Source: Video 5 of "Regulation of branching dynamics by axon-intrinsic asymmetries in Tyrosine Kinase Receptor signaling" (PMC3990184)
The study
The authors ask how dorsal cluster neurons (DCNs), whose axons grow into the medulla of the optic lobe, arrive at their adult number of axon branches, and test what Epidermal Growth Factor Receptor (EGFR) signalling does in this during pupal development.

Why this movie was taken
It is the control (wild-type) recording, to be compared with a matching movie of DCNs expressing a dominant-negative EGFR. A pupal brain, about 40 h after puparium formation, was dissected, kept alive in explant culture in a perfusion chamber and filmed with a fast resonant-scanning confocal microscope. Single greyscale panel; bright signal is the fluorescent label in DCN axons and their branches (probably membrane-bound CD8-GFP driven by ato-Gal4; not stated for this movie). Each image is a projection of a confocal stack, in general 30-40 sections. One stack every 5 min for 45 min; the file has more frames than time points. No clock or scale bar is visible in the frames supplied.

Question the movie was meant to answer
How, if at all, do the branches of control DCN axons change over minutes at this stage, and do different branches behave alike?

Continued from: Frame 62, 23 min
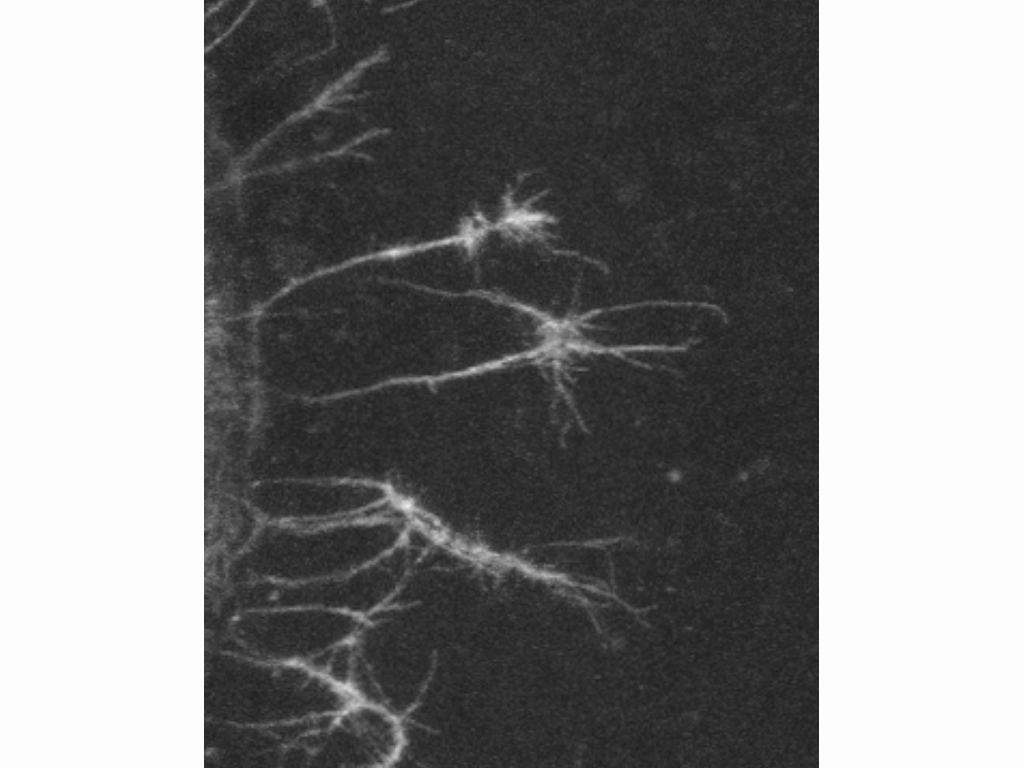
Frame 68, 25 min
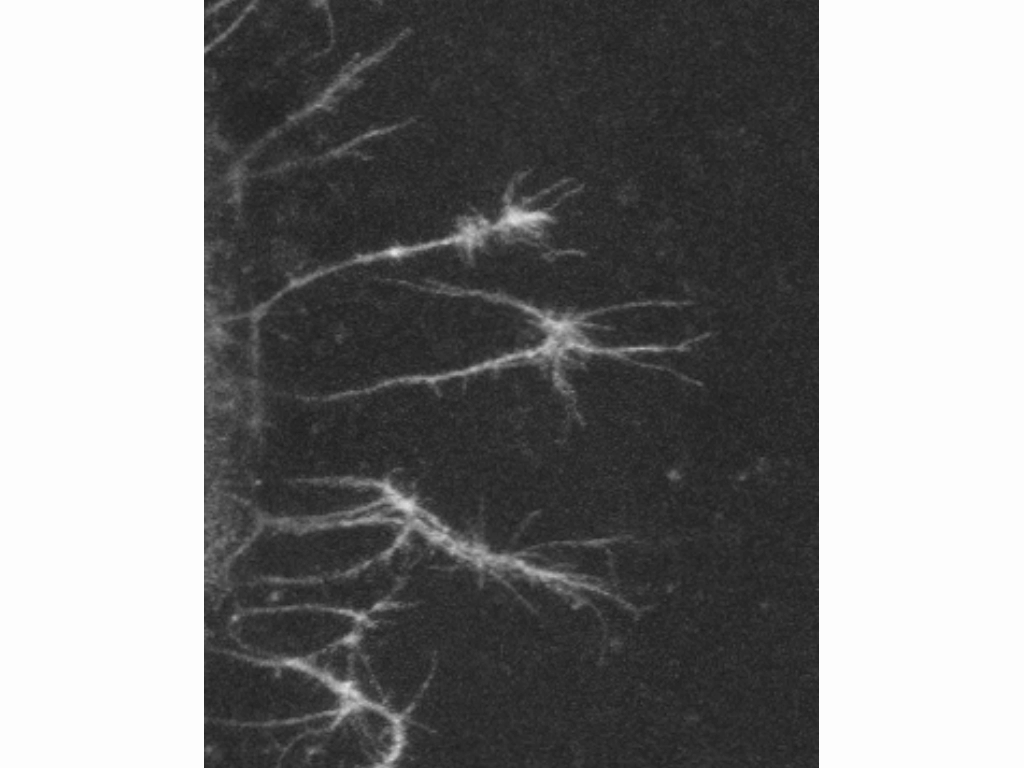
The crowned axon's forward branches have exchanged roles. The thin lower branch, which had mostly been withdrawing since 9 min, has clearly regrown, so even prolonged withdrawal does not mean elimination. The middle branch has tilted its fine tip forward, while the upper one has shortened and lost its bend. These opposite changes again favour branch-by-branch control, probably through local actin assembly. The crown's backward branch now has a second fine strand beside its tip, and another small spike has sprouted on the shaft near the existing one.

The strand joining the tuft's proximal cluster to the backward branch is gone, as is the crown's upright process, so no apparent link between these neighbours has lasted. The tuft has lengthened its upper filopodia while shortening its long lower one.

Both upper axons have extended their tips, the topmost losing most of its newly sprouted side processes. The fascicle has added fine processes above and below its shaft; its long side branch persists at nearly the same length, the most durable branch here.

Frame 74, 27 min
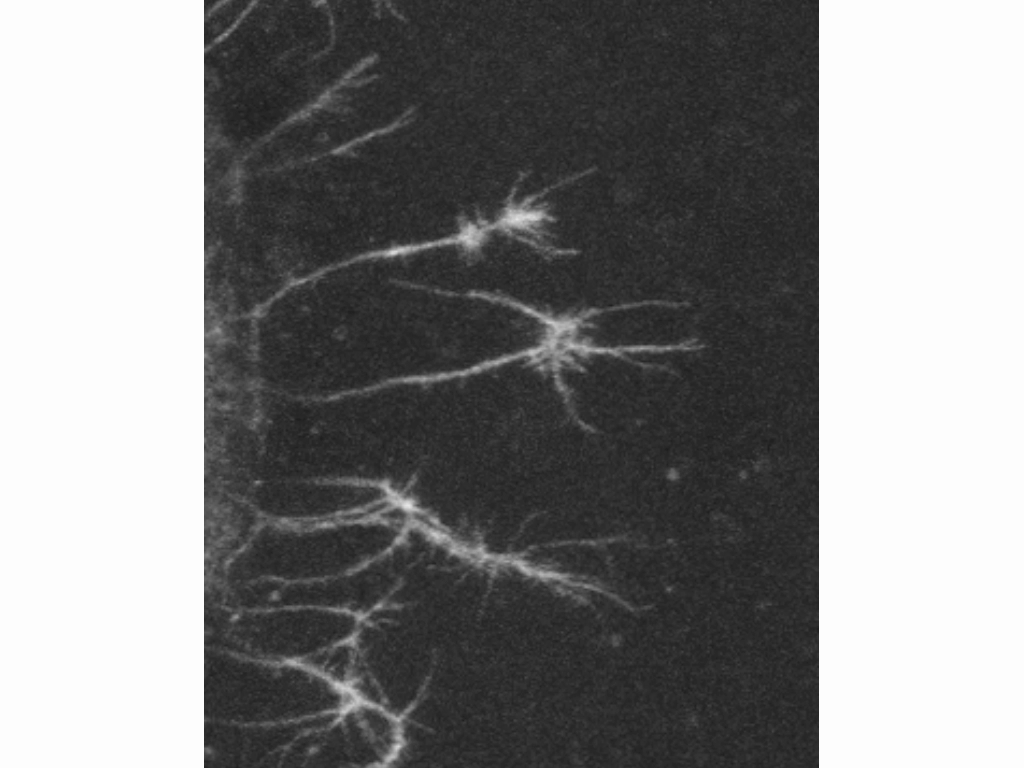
The axons are pruning many of their fine processes while keeping the branches that bear them, so most losses at this stage change the exploratory fringe rather than the main branch pattern. The fascicle has withdrawn its long, curved distal process and another below its shaft, yet its long side branch holds nearly the same length. It has also raised a short new spike at its proximal bend, so protrusion has not stopped.

In the crowned axon, the lower forward branch has lost much of its regrowth from 25 min, whereas the upper one barely changes and the middle one straightens. Both shaft spikes have largely gone. The sideways branch has resolved from a ragged end into a smoother, slightly longer process; actin protrusions may be consolidating into one, though overlapping strands separating in depth could look similar. The backward branch likewise now shows a single strand.

The tuft extends one upper filopodium while a neighbouring one is lost. The topmost axon's tip has retracted, leaving short distal prongs.

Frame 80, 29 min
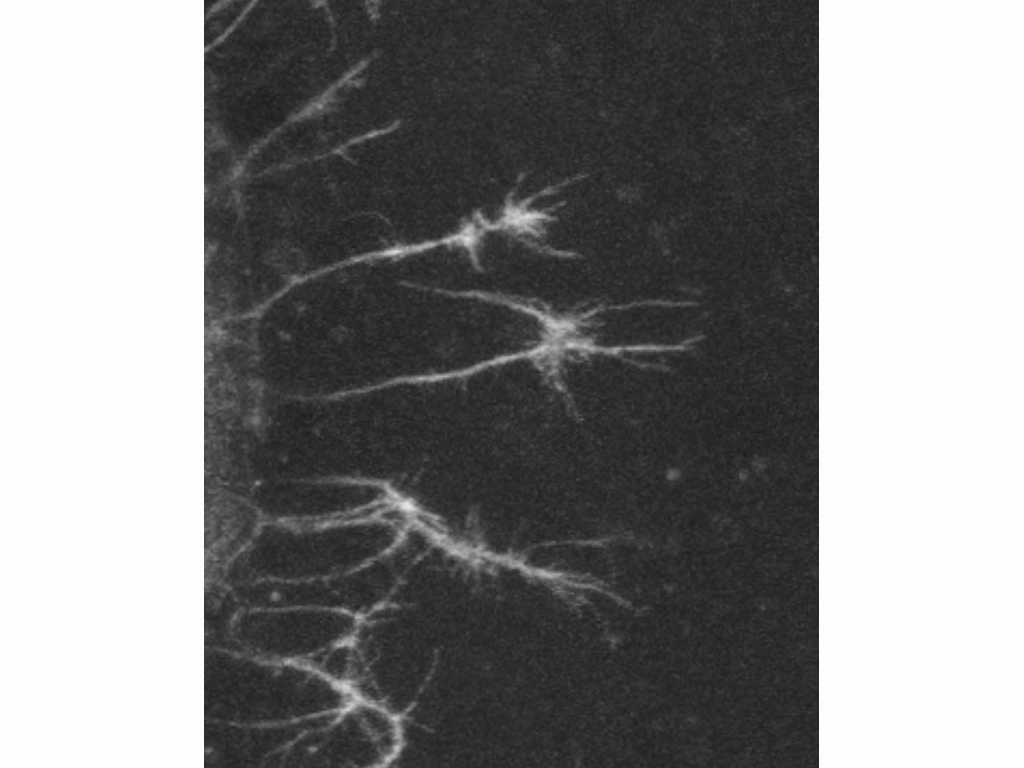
The crowned axon's sideways branch has not consolidated: it is shorter, fainter and ragged again, which corrects my suggestion at 27 min that its protrusions were merging into a steadier process. Its main strand probably withdrew while fine actin-based protrusions spread near its base, although movement out of the imaged depth could also dim it. The rest of this axon does not follow. Its upper forward branch has edged outward, the middle one holds its length with an upturned tip, and a small spike has reappeared on the shaft.

The tuft's proximal cluster, until now mostly short processes, has sent a stout process toward the crown's backward branch without reaching it. A faint, curved filament also arches beside the previously smooth shaft; if it belongs to this axon, protrusion is not confined to its distal end.

The fascicle has exchanged a curved upper process for a short, broad, upright one nearer its base, while its long side branch persists. The lower of the two upper axons has pulled back its tip.

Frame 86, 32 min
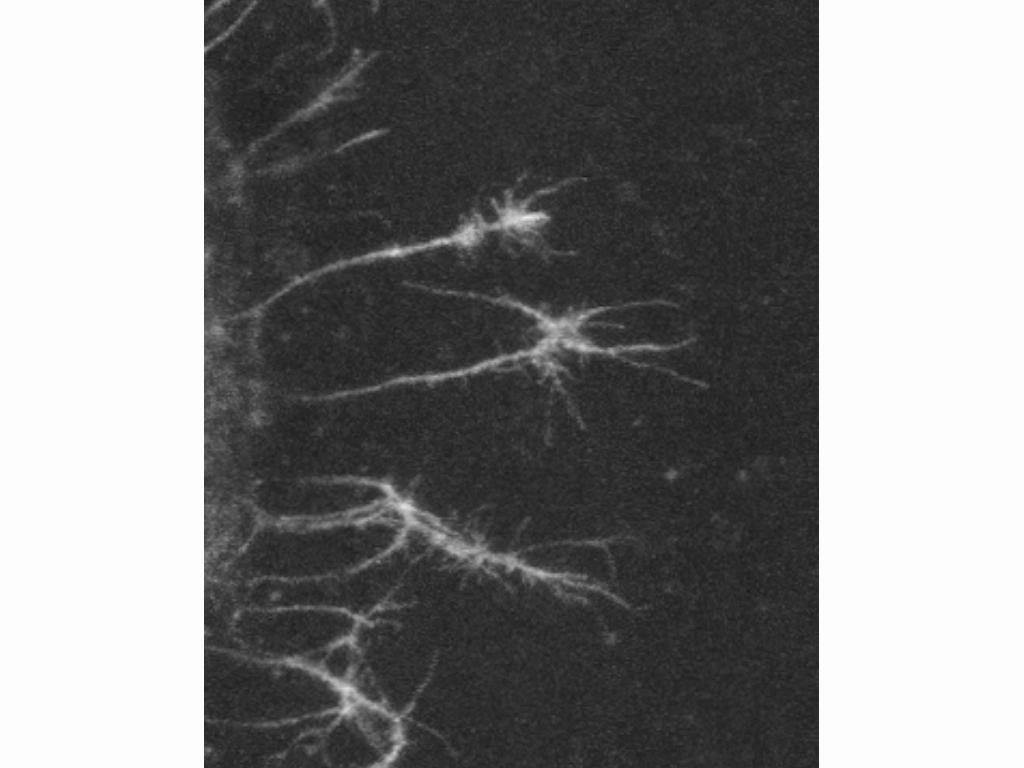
The crowned axon has redirected growth to its lower forward branch, which has regrown past the tip of the middle one, its second clear recovery after withdrawal. The upper forward branch has meanwhile shortened and the middle one has barely changed, which again points to branch-by-branch control. A short new process has appeared between those two. The sideways branch, faint and ragged at 29 min, now carries two distinct thin processes, so its withdrawal was followed by renewed protrusion, probably by actin assembly. The backward branch keeps its length.

The tuft's stout process toward that branch has gone, so thickness did not preserve it. Its lower filopodium has thinned and shortened, while its leading end has become a compact, blunt tip, perhaps from filopodia drawing in or bundling. The filament beside its shaft has mostly faded.

The fascicle has lost its broad upright process and raised a thin one further out; its long side branch persists. The topmost axon has forked near its tip.

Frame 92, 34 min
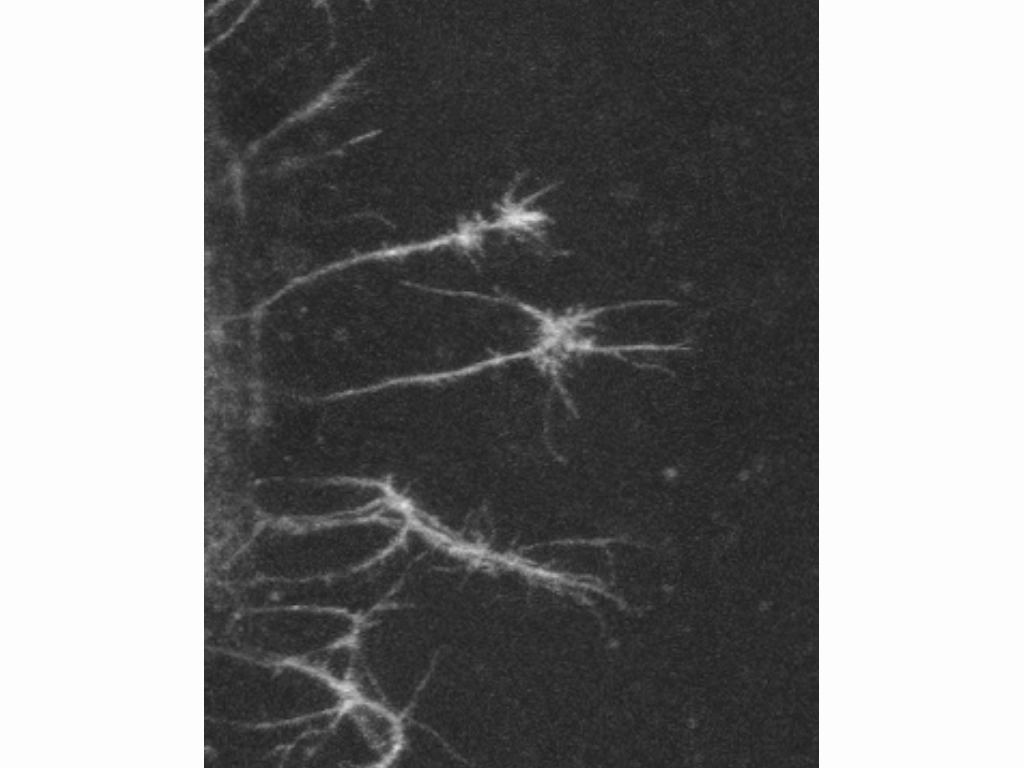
The crowned axon has withdrawn its most recent gains while keeping its older branches. Its lower forward branch, which had just outgrown the middle one, has pulled back well short of it, and the new process between the upper and middle branches has gone. Those two main branches barely change, apart from the middle one losing its upturned tip, and the backward branch holds its length. The two sideways processes diverge: the fainter one has lengthened into a thin curve as the other shortens slightly. Neighbouring protrusions can thus differ even with a shared base, probably through local differences in actin assembly or adhesion. The crown's core has also become more densely fringed with short spikes.

The tuft has shortened its long upper filopodium, while its proximal cluster has again put out a thin process toward the crown's backward branch, where a stouter one was lost, so that spot may favour protrusion. The filament near its shaft is visible again, so its fading at 32 min was not lasting loss.

The fascicle has exchanged its thin upright process for a faint loop nearer its base; its long side branch persists. The topmost axon has lost its fork.

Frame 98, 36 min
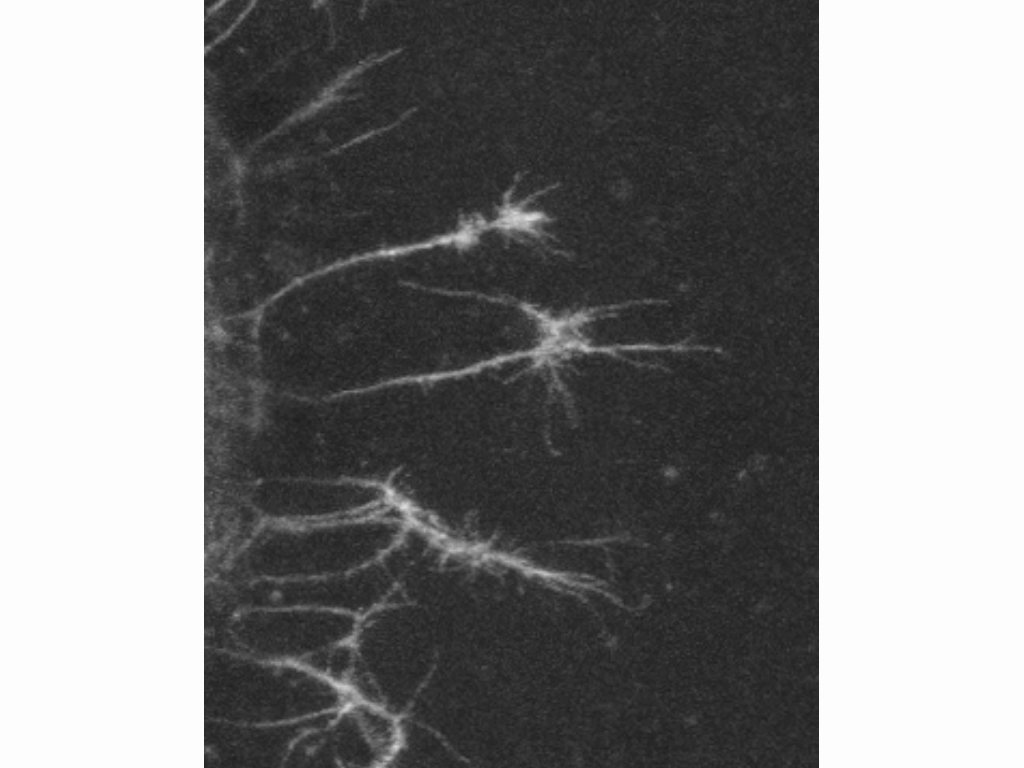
The middle forward branch of the crowned axon, long the steadiest, now makes the clearest advance in this cell, its tip moving well ahead and bearing a small side prong. Its sisters do not join in: the upper branch shortens slightly and the lower one barely moves, so a branch with a stable core can still lengthen on its own. Actin-driven protrusion at the tip probably leads; whether microtubules follow is unknown. The backward branch holds, a new short process emerges beneath the crown, and the two sideways processes stay nearly the same length, the thicker one fading and turning ragged.

Both upper axons extend their tips together, recovering from earlier withdrawal. The tuft changes little, but the filament beside its shaft has mostly faded again.

The fascicle's loop has given way to short spikes, while its proximal spike lengthens and its distal tip curls into a hook. Its long side branch keeps its far end but has dimmed near the base, through thinning or a shift in depth, so this most durable branch may be less secure than it looked.

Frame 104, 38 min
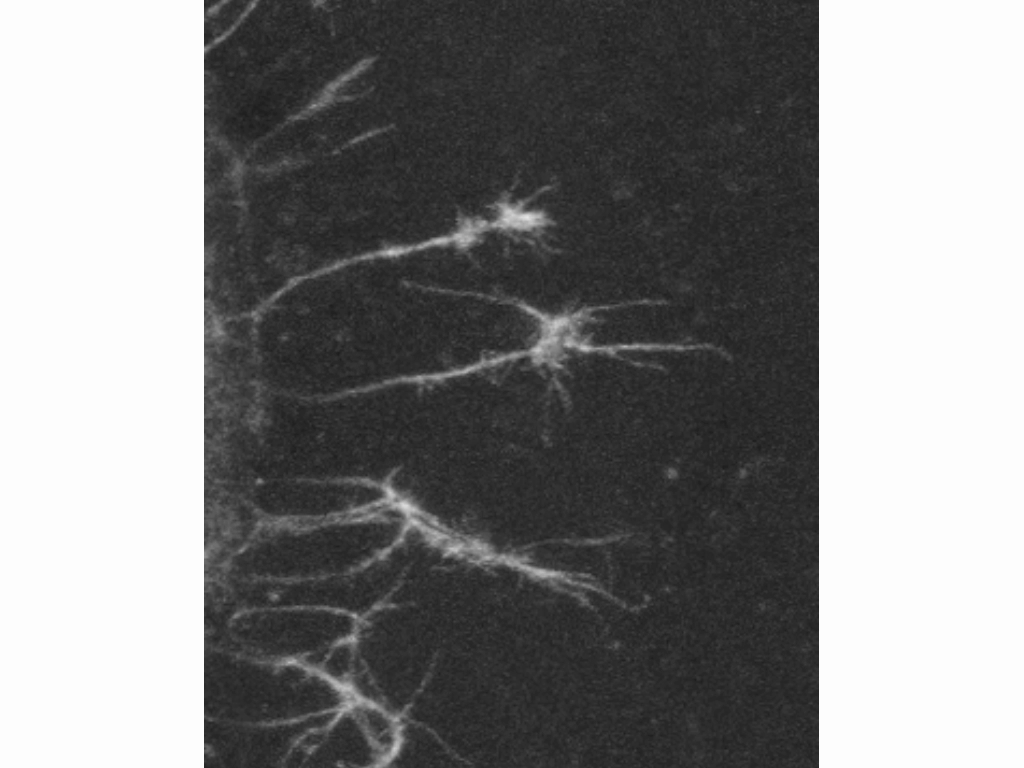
The fascicle's long side branch has survived its apparent weakening: it is again traceable from base to tip, only slightly shorter. This corrects my doubt at 36 min; its base had more likely thinned briefly or shifted in depth than begun to be eliminated. The shaft around it has meanwhile lost its upright spikes and a faint distal process, so fine protrusions turn over while the branch stays.

The crowned axon makes the same distinction. Its middle branch has kept its advance and edged on with a bent tip, losing only its side prong, and the upper, lower and backward branches hardly change. Both sideways processes have shortened, the thinner one also fading, while new short spikes line the shaft near the crown, probably from local actin assembly.

Both upper axons have pulled back together, cancelling their shared advance, and the topmost now carries a side prong. Their matched reversals may reflect a common influence, though a small tissue shift could contribute. The tuft has only shortened its upper filopodia.

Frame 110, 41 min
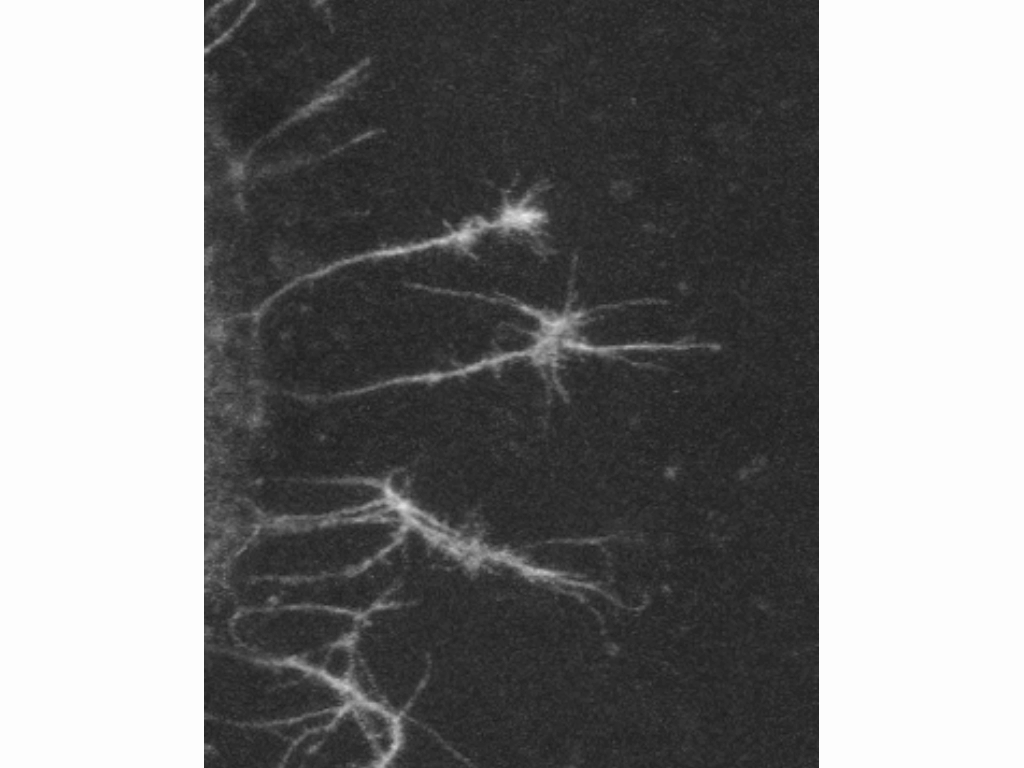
The crowned axon is still starting new branches from its core while its established ones hold, so exploration has not wound down as the recording nears its end. A thin upright process has risen well clear of the crown within one interval, at nearly the same place and height as the one at 5 min; a short curved one now points back beneath the backward branch. Both are probably actin-led trials, and the first suggests a site that favours protrusion. The upper, lower and backward branches barely change. The middle branch keeps most of its recent advance, losing only its bent tip, again fitting a stable shaft with a labile end. Several fine spikes farther back along the axon have gone, so protrusion has shifted toward the core.

The curved process on the fascicle's distal underside stands out again after being faint, by regrowth or by returning to the imaged depth. The fascicle's proximal spike has curled into a small hook, and short spikes have regrown on its shaft. Its long side branch persists, slightly shorter. The topmost axon has lost its side prong, and the tuft's proximal cluster has raised a small spike.

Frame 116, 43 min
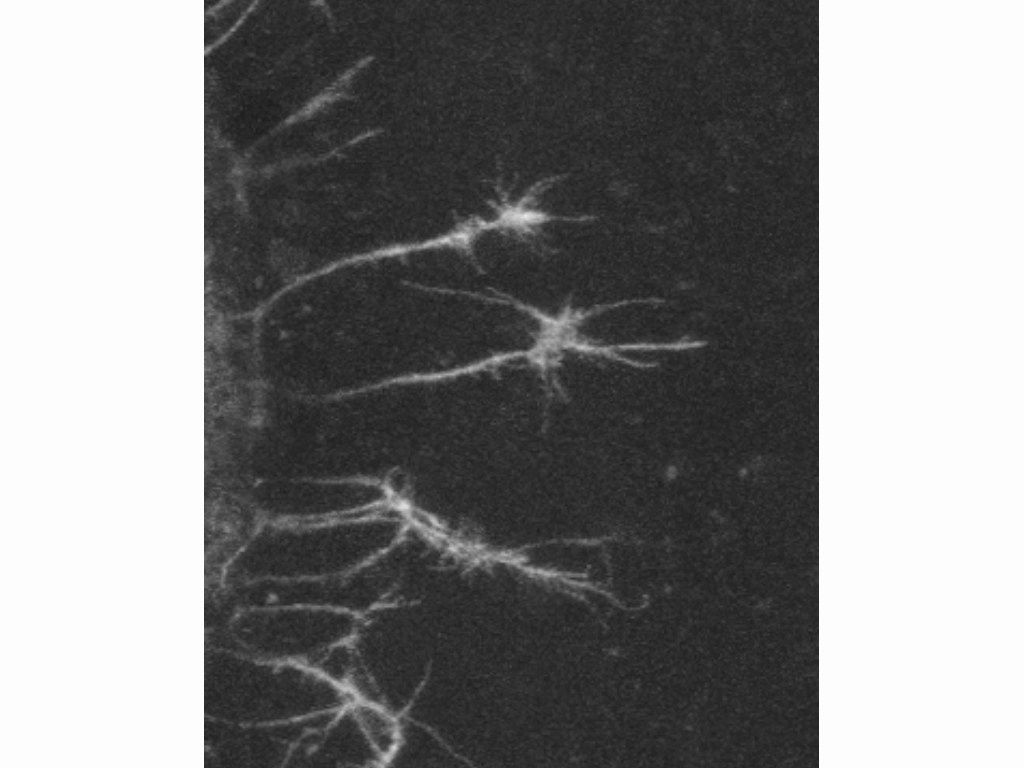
The tuft has resumed exploring while the crowned axon gives up its newest trials, so both cells remain in turnover near the end of the recording. The tuft has sent a thin filopodium straight ahead, lengthened an upper one, and extended a process from its proximal cluster toward the crown's backward branch, with a clear gap remaining. Such quick, thin outgrowth is probably actin-driven.

Within one interval the crown's tall upright process has shrunk to a stub and the curved one beneath the backward branch has gone, so the shift of protrusion toward its core at 41 min did not last. The backward branch keeps its length and now shows a second fine strand midway, either a new side process or a strand separating in projection. The middle and lower forward branches shorten slightly; the upper one holds.

The fascicle's curved distal process has dimmed but can still be followed almost to its last tip, so withdrawal is not shown. The small hook at the fascicle's proximal bend has survived the interval, and its older long side branch persists.

